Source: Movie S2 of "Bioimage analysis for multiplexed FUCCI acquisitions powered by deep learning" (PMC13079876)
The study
The authors train neural networks to segment nuclei and assign cell-cycle phase in noisy live-cell fluorescence images, using the FUCCI sensor, a cytoplasmic alpha-tubulin reporter, or both.

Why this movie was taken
It compares three classification networks on the same time-lapse of HT1080 human fibrosarcoma cells, imaged at 20x. FUCCI marks nuclei cyan in G1, magenta in S/G2/M and both colours in G1/S. Alpha-tubulin is tagged with tagRFP; an EGFP actin reporter, not obviously displayed, overlaps spectrally with the cyan channel. Three side-by-side panels of the same field appear to be, left to right: tubulin only in grey (1-channel network), the two FUCCI channels (2-channel), and FUCCI plus tubulin (3-channel); this order is inferred from the images. Boxes are network predictions around each segmented mask, not ground truth: cyan G1, brown G1/S, magenta S/G2/M. Printed clock 0 to 1440 min, 97 frames, so about 15 min apart. Scale bar length is not stated.

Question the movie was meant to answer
How do the detected nuclei and assigned phases compare between the three networks over time?

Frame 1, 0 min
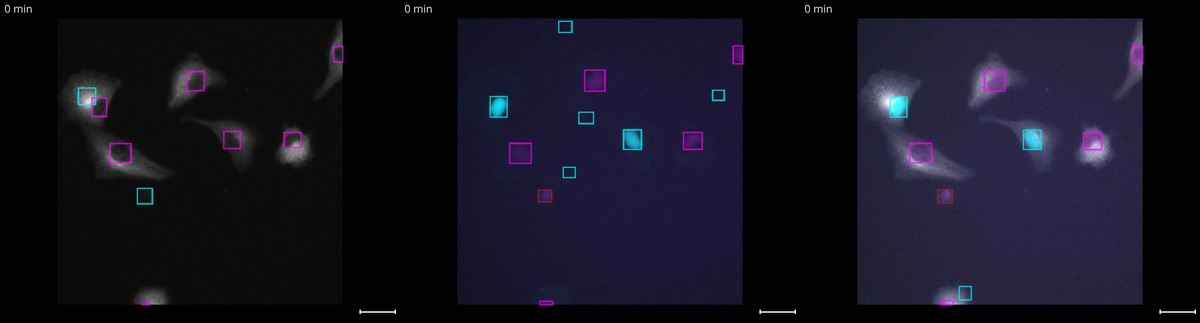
These HT1080 fibrosarcoma cells report their cell-cycle phase through two proteolytic programmes. In standard FUCCI designs, a Cdt1 fragment builds up in G1 and is destroyed as S phase begins, while a Geminin fragment is destroyed by APC/C from late mitosis through G1 and then accumulates through S and G2. Both coexist for a time around G1/S. Tagged tubulin adds the microtubule cytoskeleton, which shows cell shape and leaves the nucleus as a darker gap. The experiment asks how much phase information each signal carries over a day.

The culture is sparse and unsynchronised. Two cells have strong G1 reporter in their nuclei. One of these is broadly spread, with microtubules radiating from a bright focus beside the nucleus, probably the centrosome. Several neighbours, some elongated and one compact, carry the weaker S/G2/M signal. The compact cell could be nearing division or just poorly spread; no spindle is resolved.

Tubulin alone seems to say little about interphase stage: that network calls the central G1 cell S/G2/M and places two boxes on the spread cell. The FUCCI-only network marks several G1 objects where no cell is evident. A small S/G2/M-reporter-positive body with only faint signal in the tubulin channel, called G1/S by both FUCCI networks and G1 by tubulin alone, may be a dying cell or debris.

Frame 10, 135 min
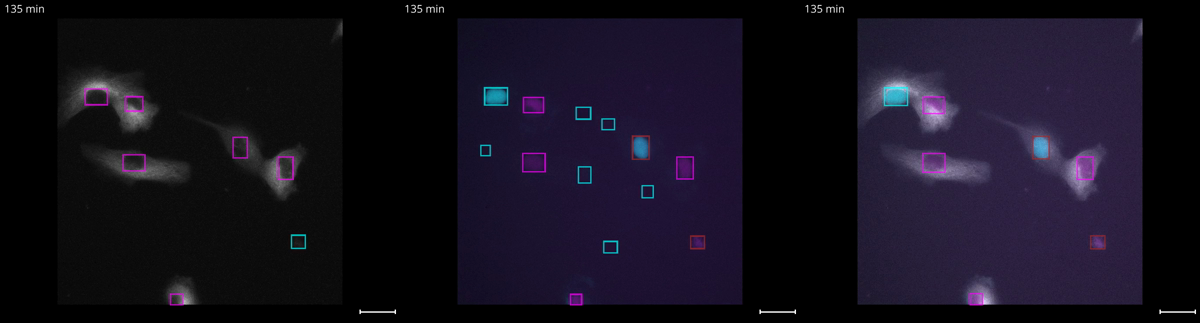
The central cell is probably passing from G1 into S phase. By 120 min both FUCCI networks relabel its nucleus G1/S and keep that call at 135. The evidence is S/G2/M reporter appearing from about 105 min in a nucleus that had nearly none; its G1 reporter dims by about a quarter by 135, but so does the spread G1 cell's, so that fall alone says little. In standard FUCCI the rise means APC/C has been switched off, letting Geminin accumulate before the Cdt1 fragment is gone. The tubulin-only network calls this cell S/G2/M throughout, so it does not register the transition.

The other tracked cells keep their reporter state while they migrate. The upper S/G2/M cell retracts into a compact shape, briefly touches the central cell's long process, then moves against the spread G1 cell. Its nucleus stays single, so this is probably retraction during migration, not mitosis. The compact right-hand cell spreads out, making imminent division unlikely.

The small, faint body vanishes by 30 min; a similar one appears elsewhere by 120. If they are the same object, floating debris or a dead cell fits best.

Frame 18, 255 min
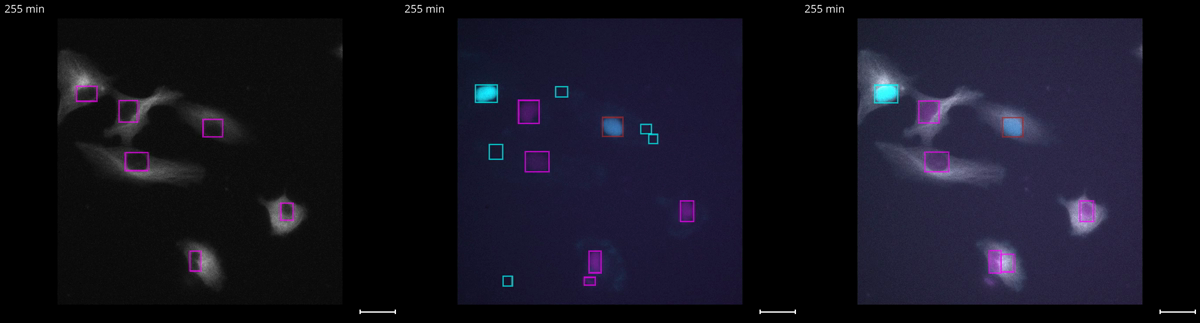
The two cells carrying G1 reporter are diverging. The broadly spread cell's nucleus recovers from a dip around 150 min to slightly above its starting brightness by 255, and carries no S/G2/M reporter, so it is probably still in G1 with its Cdt1 fragment protected. The central nucleus keeps its mixed signal: S/G2/M reporter goes on rising while G1 reporter dims slightly by 255 min, as expected if S-phase destruction of that fragment has begun. Both FUCCI networks still call it G1/S, while tubulin alone labels both cells S/G2/M.

The right-hand S/G2/M cell crawls away from the central cell. A thin tether stretches between them by 210 min and is gone by 240, and the cell then pulls in its tail, probably by actomyosin contraction once adhesion gives way.

Another S/G2/M cell migrates in from below, its nucleus behind a bright tubulin focus, probably the centrosome. The three-channel network gives it two boxes, but only one nucleus carries reporter, so this is oversegmentation, not division.

The small, faint body moves faster than any cell between 150 and 180 min, strengthening the case for floating debris.

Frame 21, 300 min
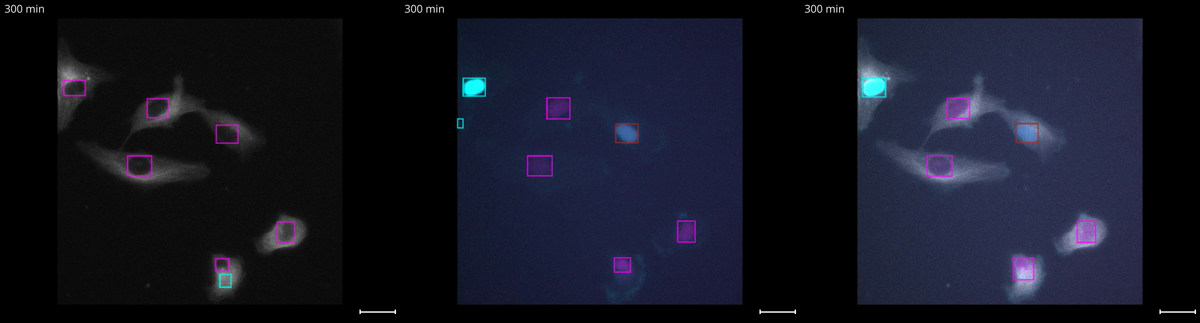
The HT1080 cells mostly migrate over this interval; no cell completes a phase change. The lowest S/G2/M cell turns: it pulls in a long trailing process between 270 and 285 min, and its nucleus shifts from beside the bright tubulin focus to behind it as the cell heads downward. This probably reflects the nucleus being repositioned as the migration axis reorients. A faint rim at the advancing edge in the G1-reporter channel is probably spectral overlap from the actin reporter in a lamellipodium.

The upper S/G2/M cell leaves the spread G1 cell, drawing out a thin strand by 285 min, and moves closer to the central cell. The central nucleus stays mixed and G1/S in both FUCCI networks, its G1 reporter slipping further as its S/G2/M reporter holds. The spread nucleus brightens until it saturates the display, which fits Cdt1-fragment accumulation but hides any further rise.

The three-channel network now gives the lowest cell one box, supporting oversegmentation, while tubulin alone calls its focus G1. The drifting body leaves the field after 270 min.

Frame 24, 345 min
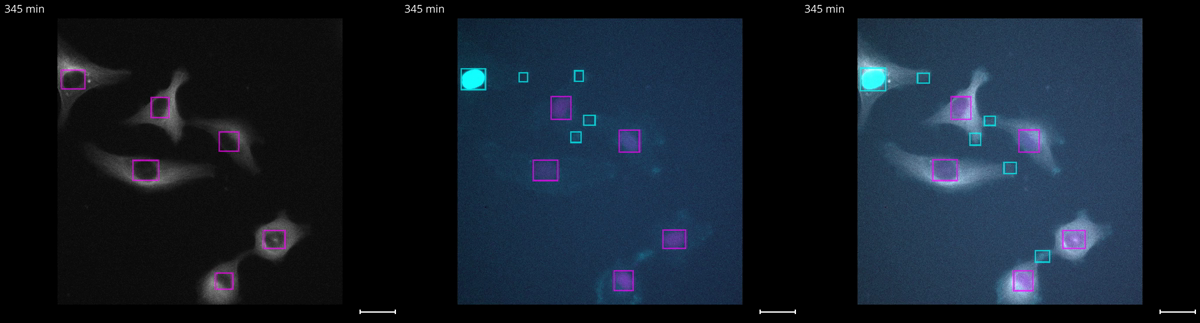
The central cell has probably gone from the G1/S overlap into S phase proper. Its nucleus loses most of its G1 reporter by 345 min even though the background in that channel rises, leaving mainly S/G2/M signal. This is what replication-coupled or SCF-dependent ubiquitination of the Cdt1 fragment would produce, depending on the FUCCI version (PMC10958192). Both FUCCI networks switch to S/G2/M at 345, about 4 h after G1/S was first called; tubulin alone never changed its label. The spread cell's nucleus stays bright with G1 reporter.

The right-hand and lowest cells make contact: a thin process links them at 330 and has thickened by 345. They approached as separate cells, so this is not a cytokinetic bridge. A tubulin focus now overlies the right-hand nucleus, probably its centrosome; no spindle is visible. The upper cell pulls back from the central one, and their contact narrows to a fine point by 345.

Small G1 boxes appear on processes and cell tips, not nuclei, probably actin overlap made worse by rising background.

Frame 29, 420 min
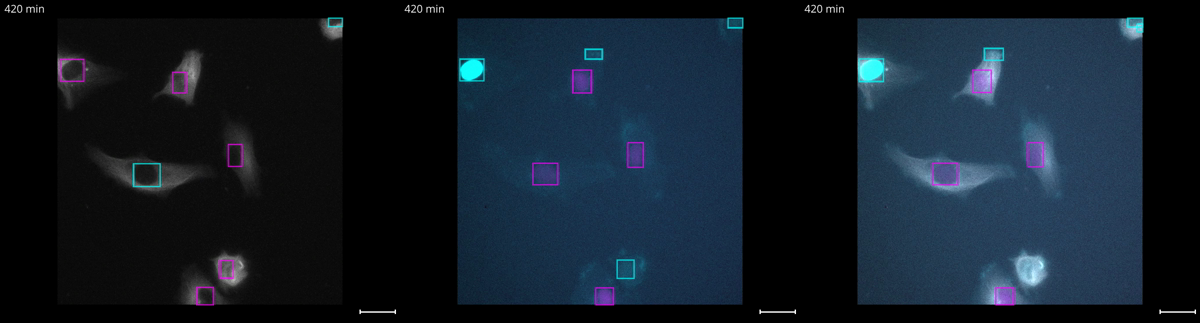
The right-hand S/G2/M cell divides. It withdraws into a bright sphere between 345 and 360 min, stays round at 375, and is two touching bodies by 390, so rounding to cleavage takes roughly 15 to 45 min. Rounding probably reflects CDK1-driven loss of adhesion and cortical stiffening; the greater thickness contributes to the bright tubulin signal. The focus over its nucleus at 345 was therefore probably a late-G2 or prophase centrosome, though no spindle is resolved. Its thin link to the lowest cell persists at 360 and fades afterwards.

The S/G2/M reporter is lost by 390, as expected when APC/C destroys the Geminin fragment at mitotic exit. The daughters' early G1 boxes probably follow actin overlap, because no strong nuclear G1 reporter has appeared. By 420 they form a tight, irregular cluster, perhaps overlapping as they begin to respread, and no network resolves two nuclei; the three-channel network marks neither.

Tubulin alone now calls the elongated S/G2/M cell G1, without a matching reporter change.

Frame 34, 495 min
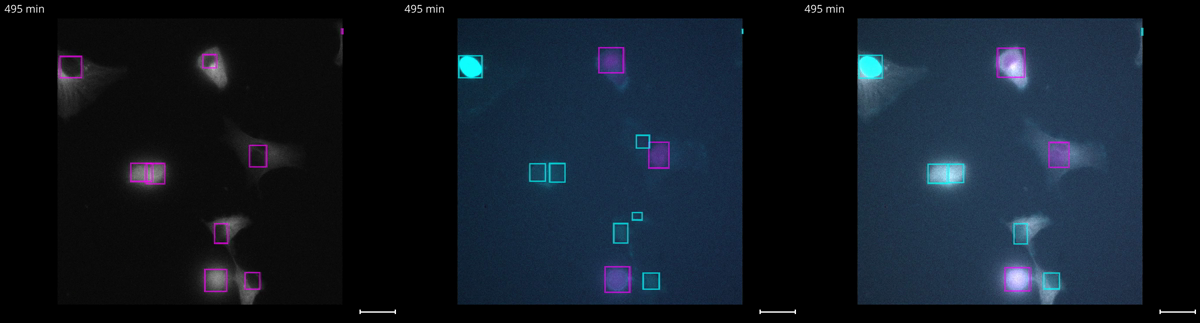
The elongated S/G2/M cell divides and the lowest cell enters mitosis. The elongated cell is still spread at 435 min. By 450 it contracts around two bright tubulin foci at its nucleus, probably separated centrosomes in prophase. It is a sphere at 465 and a touching pair by 480, so prophase to cleavage takes about 30 min. S/G2/M reporter looks faint in the sphere, but this cell's signal was the weakest in the culture, and the fall is no larger than release from the nucleus into the whole cell would give. It is gone by 480, as expected once APC/C has destroyed the Geminin fragment.

The lowest cell rounds by 480 but stays single and reporter-positive at 495. Its signal fills most of the sphere, as expected if nuclear envelope breakdown released the reporter before APC/C removes it.

The earlier daughters respread and move apart, joined by a thin tubulin strand that may be a persisting intercellular bridge. Both FUCCI networks call both pairs G1 without strong nuclear G1 reporter, while tubulin alone calls them S/G2/M.

The upper cell compacts around a bright focus beside its nucleus, possibly approaching mitosis.

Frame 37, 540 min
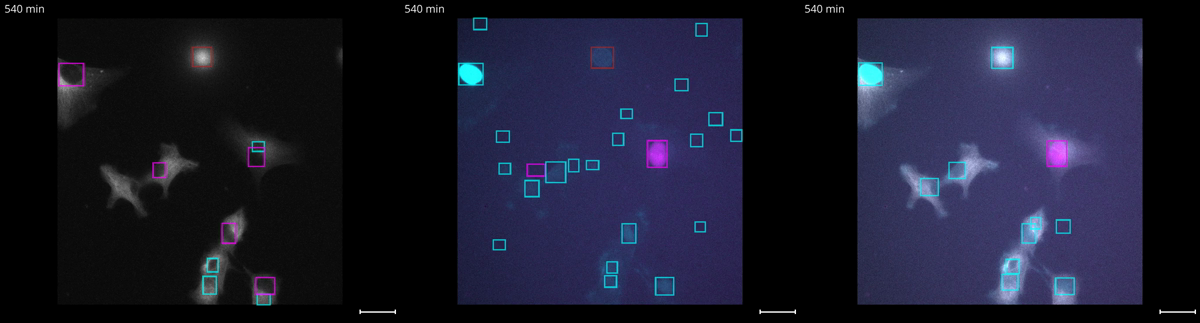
Mitotic exit now spreads through the culture. The lowest cell cleaves between 495 and 510 min, and its S/G2/M reporter is gone when two bodies first appear, consistent with APC/C clearing the Geminin fragment. The daughters are already respreading at 525.

The upper cell does enter mitosis: it is a bright sphere by 510 and still single at 540. Its reporter persists at 525 but is lost by 540 although background in that channel rises, so APC/C has probably acted before visible cleavage, perhaps around anaphase. The networks call it G1/S or G1, yet no nuclear G1 reporter supports this.

The elongated cell's daughters flatten, separate and grow several protrusions by 540, probably as adhesions and interphase microtubules reform. An earlier daughter moves against the newest pair.

The central nucleus gains S/G2/M signal gradually up to 525, as expected if Geminin accumulates through S phase. The jump at 540 is mostly an imaging change, because background in that channel nearly doubles in the same frame. That shift also gives the FUCCI-only network many G1 boxes in empty space; the three-channel network largely avoids them.

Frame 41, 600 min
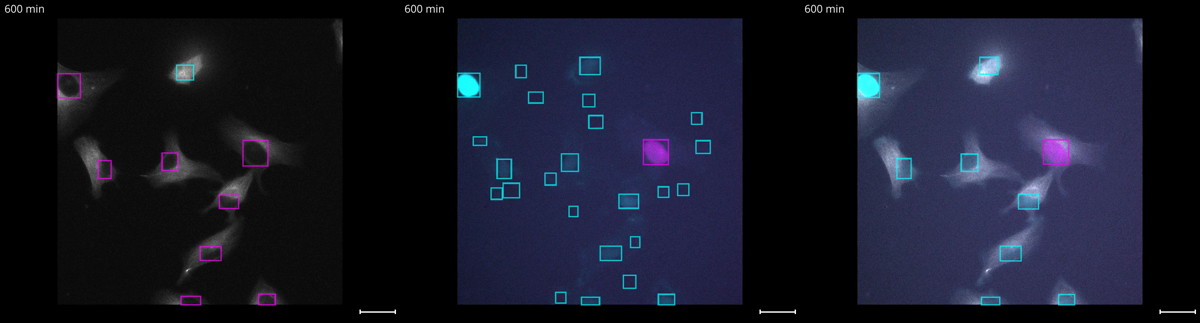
The newly divided cells are finishing their separation and probably settling into early G1. The elongated cell's daughters stay joined by a process at 555 min. It thins by 570 and is broken by 585, leaving a bright tubulin stub on one sister, which fits abscission roughly 100 min after cleavage, although the cut itself is not resolved. The lowest cell's daughters also pull apart. A short, very bright tubulin rod lies between them at 570 and then stays on one sister's tail, probably bundled microtubules of the midbody bridge.

Several daughter nuclei now show faint G1 reporter inside the tubulin-poor gap. This suggests the Cdt1 fragment is beginning to accumulate, so the FUCCI networks' G1 calls no longer rest on actin overlap alone. Tubulin alone calls most daughters S/G2/M.

The upper cell loses its spherical shape by 555, confirming that it is leaving mitosis, but two daughters are not resolved. The central cell remains S/G2/M.

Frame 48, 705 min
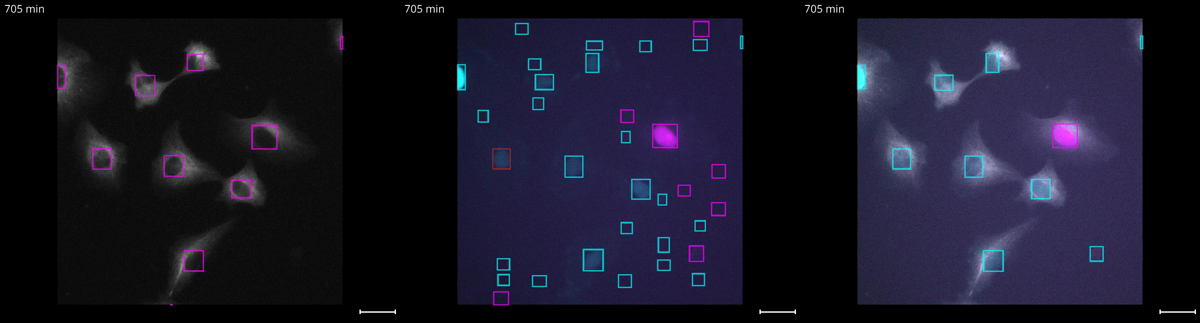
The upper cell has divided, and its daughters are now separating. It stays compact to 615 min, and by 630 to 660 min two nuclei lie side by side in a flattening pair. The sisters then crawl apart, and by 705 min only a thin tubulin-containing strand joins them. This is probably the intercellular bridge being stretched before abscission, roughly 2.5 h after mitotic exit; no cut is visible.

The older daughters spread further, and their nuclei look larger and rounder, with clearer G1 reporter. That fits early-G1 nuclear growth and Cdt1-fragment accumulation, although they remain much dimmer than the spread G1 cell, now drifting out of the field.

The central nucleus stays strongly S/G2/M; its brightness fluctuates between frames, so further Geminin accumulation is uncertain. Tubulin alone calls nearly every daughter S/G2/M by 705 min. The FUCCI-only network marks empty space and calls the left daughter G1/S without an evident Geminin rise. The three-channel network makes far fewer such errors; its persistent extra box from 645 min sits on a very faint, motionless round body in the tubulin channel, probably debris or a cell remnant.

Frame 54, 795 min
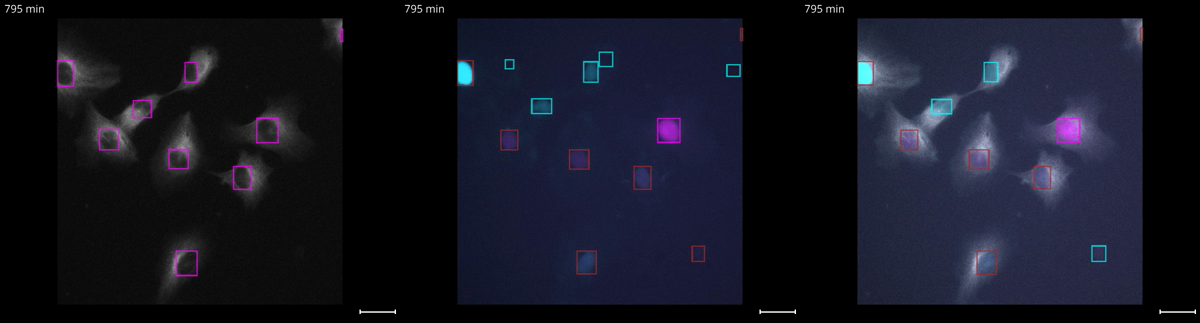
Several older daughters are probably crossing from G1 into S phase, roughly four to six hours after the divisions that produced them. The left, middle and right daughter nuclei shift from dim G1 reporter towards a mix, gaining S/G2/M reporter from about 720 min and losing G1 reporter by 765 to 795. This fits APC/C-Cdh1 inactivation letting Geminin accumulate while the Cdt1 fragment remains. Background in the S/G2/M channel falls meanwhile, and the younger upper sisters stay G1, so a background shift is unlikely to explain it. Both FUCCI networks call G1/S, so the FUCCI-only call on the left daughter at 705 was probably an early detection, not an error. The lowest daughter follows later, with its S/G2/M signal just rising.

The upper sisters crawl back together around 735 to 765 min, then draw out a thin strand again by 795; either the bridge is uncut or they have re-adhered.

The spread cell also seems to leave G1: S/G2/M reporter, absent until about 700 min, climbs steadily beneath its still intense G1 reporter, and both FUCCI networks add G1/S boxes. Part of its nucleus lies outside the field, so the start is uncertain by half an hour or so. The central cell stays S/G2/M, and tubulin alone still calls nearly every nucleus S/G2/M.

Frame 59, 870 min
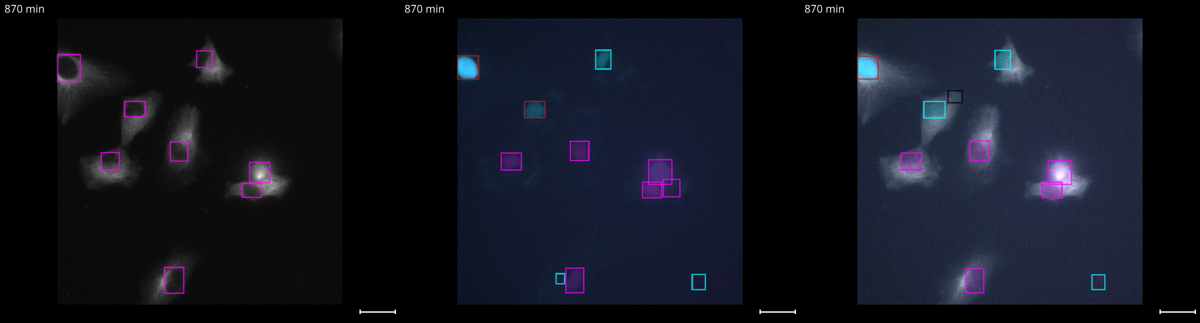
The central cell enters mitosis, about 7.5 to 8 h after its S/G2/M call. Between 795 and 810 min it rounds around two bright tubulin foci, probably separated spindle poles, while reporter spreads beyond the former nucleus, as expected after envelope breakdown. It then lies against, or partly over, the right daughter. At 870 it remains undivided, with one compact tubulin focus and retained reporter, so APC/C has probably not yet cleared Geminin. This mitosis already outlasts the earlier ones; an end-on spindle or delayed chromosome alignment could explain the single focus. Tubulin alone calls it G1 at first.

The left, middle, right and lowest daughters lose G1 reporter and become S/G2/M by 855, consistent with S-phase destruction of the Cdt1 fragment. This strengthens the lowest cell's earlier G1/S call.

The upper sisters' strand thins at 855 and is gone by 870, either late abscission or lost re-adhesion. Both nuclei remain mainly G1. The spread nucleus keeps gaining S/G2/M reporter and its G1 reporter starts to fall by 870, so it is moving through a long G1/S overlap.

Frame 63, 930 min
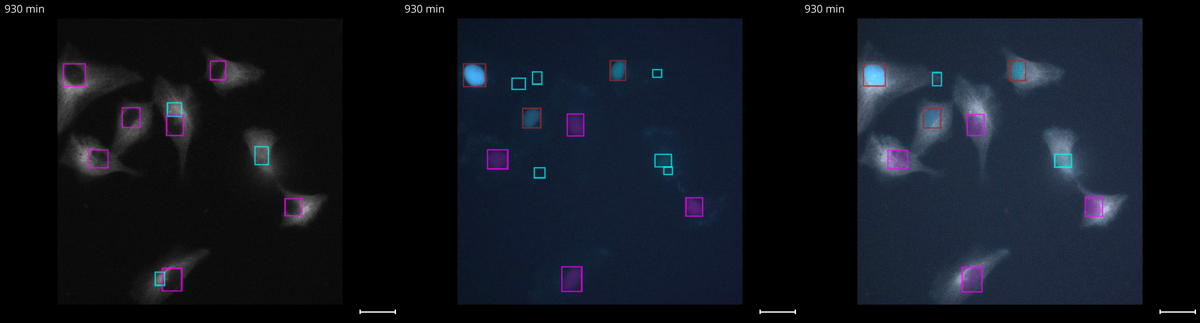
The central cell leaves mitosis. Its S/G2/M reporter and intense tubulin focus are gone by 885 min, as expected if APC/C has destroyed Geminin and the spindle has disassembled, roughly 60 to 90 min after rounding. It respreads into an elongated cell with a fan-shaped front. I cannot yet resolve two daughters: only one reporter-poor body is evident, and the neighbouring right daughter keeps its own S/G2/M nucleus. Because the rounded cell sat on or against that neighbour, sisters overlapping in depth are the simplest explanation, though a failed cytokinesis is not excluded here. A thin strand joins it to the right daughter at 930; this could be an adhesion tether.

The upper sisters begin to accumulate S/G2/M reporter on top of their G1 reporter, one from about 885 and the other only faintly by 930. Both FUCCI networks call both G1/S by 915, so they are probably starting the G1/S transition slightly apart. The spread cell's G1/S and S/G2/M calls alternate, but its reporters move in one direction: S/G2/M stays high while G1 drops below its earlier level.

Tubulin alone calls the exited central cell G1 from 915, agreeing with FUCCI.

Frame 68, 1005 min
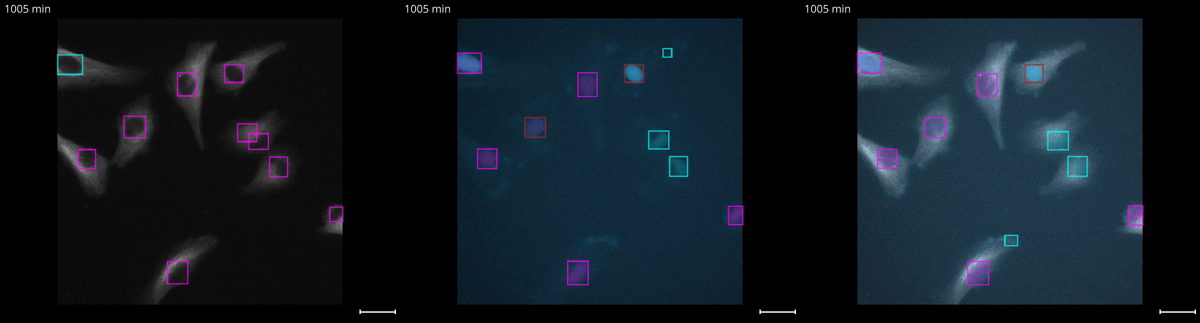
The central cell has divided. Two small nuclei lie side by side in the respreading mass at 945 min, and by 975 they belong to two flattening sisters moving apart, which had probably overlapped until then. Both FUCCI networks call them G1, and by 1005 their nuclei stand out from the cytoplasm in the G1-reporter channel despite a rising background, so the Cdt1 fragment is probably building up. Tubulin alone calls them S/G2/M from 960.

The strand to the right daughter disappears by 945, re-forms as a process by 975, then stretches thin and is lost by 1005 as that cell leaves the field. This fits an adhesion between non-sisters, not a cytokinetic bridge.

The upper sisters fall out of step. One nucleus loses G1 reporter as its S/G2/M signal rises, probably entering S phase. The other also gains S/G2/M reporter but keeps, and even increases, its G1 reporter, so Geminin has begun to accumulate without Cdt1-fragment destruction.

The spread cell's G1 reporter falls by about half between 930 and 1005 while its S/G2/M reporter holds, and both FUCCI networks keep S/G2/M from 960; it is probably crossing into S phase. Tubulin alone now calls it G1.

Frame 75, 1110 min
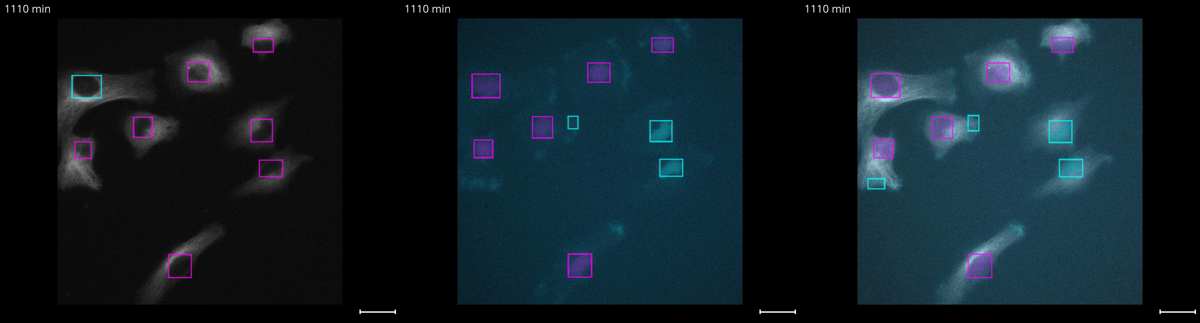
The last strongly G1-reporting cells enter S phase. The spread cell's nucleus loses its remaining G1 reporter between 1005 and 1050 min and keeps the S/G2/M signal, as expected when S-phase ubiquitination destroys the Cdt1 fragment. The upper sister that lagged stays bright in the same frames, so an imaging change cannot explain this. That sister then loses her own signal between 1035 and 1110, passing through a visible mix. Her sibling is already S/G2/M in both FUCCI networks by 1020, so the two lose the Cdt1 fragment about 90 min apart, although Geminin had begun to rise in both by about 945.

Tubulin alone calls the spread cell G1 throughout, missing its transition.

The cells keep migrating. A thin tether between the left daughter and its neighbour stretches and is gone by 1050, and the elongated upper cell withdraws its long tail but keeps an intact nucleus, so this is not mitotic rounding. The central cell's daughters spread further and their nuclear G1 reporter climbs steadily, as expected for Cdt1-fragment accumulation in G1. Small G1 boxes at cell edges probably follow actin-rich protrusions.

